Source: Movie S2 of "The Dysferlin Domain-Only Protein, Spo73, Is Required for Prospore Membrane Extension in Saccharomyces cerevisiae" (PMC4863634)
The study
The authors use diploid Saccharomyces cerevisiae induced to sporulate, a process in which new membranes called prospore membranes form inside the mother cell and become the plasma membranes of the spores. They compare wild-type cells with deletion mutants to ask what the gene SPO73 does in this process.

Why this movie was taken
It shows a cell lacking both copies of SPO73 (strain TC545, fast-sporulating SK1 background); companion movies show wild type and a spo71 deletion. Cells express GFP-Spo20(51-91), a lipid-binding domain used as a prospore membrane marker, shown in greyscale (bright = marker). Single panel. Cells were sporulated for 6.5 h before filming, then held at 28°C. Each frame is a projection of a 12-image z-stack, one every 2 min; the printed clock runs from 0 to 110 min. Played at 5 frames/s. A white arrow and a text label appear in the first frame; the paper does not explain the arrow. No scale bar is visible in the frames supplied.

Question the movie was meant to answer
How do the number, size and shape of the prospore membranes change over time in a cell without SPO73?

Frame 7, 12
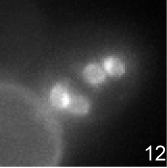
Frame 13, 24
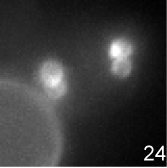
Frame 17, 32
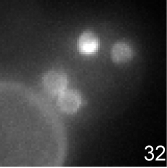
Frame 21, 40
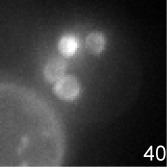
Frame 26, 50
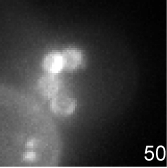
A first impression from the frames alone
The bright patch appears as a straight bar across the sac and rotates with it. Seen: the patch lies to one side at 24-28 min, lower at 30-32, and at 34 and 44-46 min it is a sharp, nearly straight band that seems to cut across the sac rather than follow its curved rim. It changes side progressively and persists. Inference: a bar could be a flattened cap or double-membrane sheet seen edge-on, an infolding, or a second small membrane stuck to the sac. If lipid or vesicles keep arriving but the sac cannot spread, excess membrane could pile up as a sheet. Its turning would also provide a marker of sac rotation. Saturation and projection could exaggerate the straight edge.

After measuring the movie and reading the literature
Lopsided bright patch on a stalled spore membrane
In one yeast cell lacking SPO73, one of the four small spore-membrane sacs carries a lasting bright patch on one side, which shifts round as the sac and its neighbour move; it sometimes looks like a straight bar, but these flattened images cannot show whether it is a sheet inside the sac or a patch of its curved wall.

The tests that would settle what this is cannot be run here: single z-planes, unclipped bar frames, a second membrane marker and EM of the same sac. What follows concerns one cell.

Without SPO73 the four prospore membranes stop as small round sacs. In this cell 1 of 4 carries a lasting bright patch on one side. The patch is real: at 28 min the sac stands alone, nothing is clipped, and the patch is about twice the dim side above background. It exceeds two sister sacs, 1.6 against 1.2-1.3 by one metric. It begins earlier than reported, at one end of the elongated young sac.

The straight bar is weaker. The patch is elongated in 7 of 13 frames, and the sac is alone in only 4 of these. At 34 min the band lies a quarter to a half radius off-centre, is about four native pixels wide and clipped in its core. A straight chord fits best in 4 of 6 frames and a tilted curved cap in 2 of 6. At 28-32 min the margins are negligible; at 34, 36 and 40 min they favour the chord, by 0.3, 0.7 and 1.6, the last from an unstable fit. Synthetic images showed that a chord and a rim arc can be told apart, but chord against cap was not tested. This evidence leans against my preferred reading without excluding it.

The patch turns by 94-122 degrees from 28 to 34 min, while the line to its partner swings 64 degrees. Half to two thirds of the turn is therefore the pair swinging together; no steady turning follows.

By eye, similar patches occur in 2 of 4 sacs of the spo71-delta movie, not clearly in the other spo73-delta movie, and not on isolated sacs in 2 wild-type movies, where bars lie at contacts or overlaps.

I put 50% on a marker-rich patch of one side of the wall, 20% each on an internal sheet and on a second attached compartment, and 10% on overlap with clipping. The authors' EM of other cells finds bubbles or intraluminal vesicles in about 40% of spo73-delta membranes. Any link is untested, and in Fig. 3D they lie around much of the membrane. More acidic lipid or a retained lip would look alike.

The paper prints this cell in Fig. 1C, and comparable uneven sacs in Fig. 3E, without comment. Figs. 4-6 were not opened. Searches found no description of such a patch, but the earlier spo71/vps13 EM paper was not reachable.

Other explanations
(1) Flat sheet, infolding or septum in the sac: about 20%. For: chord best in 4 of 6 fits; inner edge not rim-like. Against: 0.3-0.5 R off-centre, bar in only 7 of 13 frames, margins at 28-32 min negligible. 
(2) Second small membrane compartment stuck to or lying over the sac: about 20%. For: S5 shows extra small GFP bodies; overlap brightens a projection; bars mark contacts or overlaps of two sacs in wild type S1 and S4, and lie between abutting sacs in Fig. 2A. Against: four sacs are already accounted for, and the outline stays round at 28-34 min. 
(3) Overlap with the partner sac plus clipping as the whole cause: about 10%; it probably contributes at 16-24 and 42-48 min. Against: persists with the sac separate at 28-36 min and unclipped at 28 min. 
(4) Leading-edge lip seen edge-on: counted within the 50%, not separable; Don1 stays on 30% of spo73-delta membranes.

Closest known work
Nearest opened paper: PMC4863634 (source). Same strain, marker and cell in Fig. 1C; reports small sacs and, by EM in other cells, bubbles or intraluminal vesicles in about 40%. Left as new: only the time course of a one-sided patch on one sac; its link to the EM is not shown. PMC4659569 (opened by keyword): no match for asymmetry, bright, accumulation or intraluminal. PMC8372973 (opened by keyword): no match for intraluminal or bubble; 'patches' there are Stt4/Efr3 protein. PMC12967522 (not opened, abstract): maximum projection creates artificial overlaps of prospore membranes. The earlier spo71/vps13 EM work cited as reference 12 did not come up in searches, so it is unchecked.

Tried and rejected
Inner-edge curvature as proof of a flat sheet: blur alone can make it convex. Duplicate-frame check: 8-bit overflow, discarded. 40 min fit: chord favoured over cap by 1.6, kept as evidence against my reading but weak because the models placed the band in different directions. Arc against chord on the S3 lower sac: rms 19.4/21.0, 16.0/16.1, 11.1/11.4, no separation and arc radii inconsistent, so the S3 crescent rests on appearance alone. Segmentation merged neighbours in frames 13, 20, 22-24, so offsets there are unreliable. Contrast in S3, S1, S4 and S5 was not measured with the common metric; those comparisons are by eye. No intensity trend was read because display scaling is unknown and pixels clip.

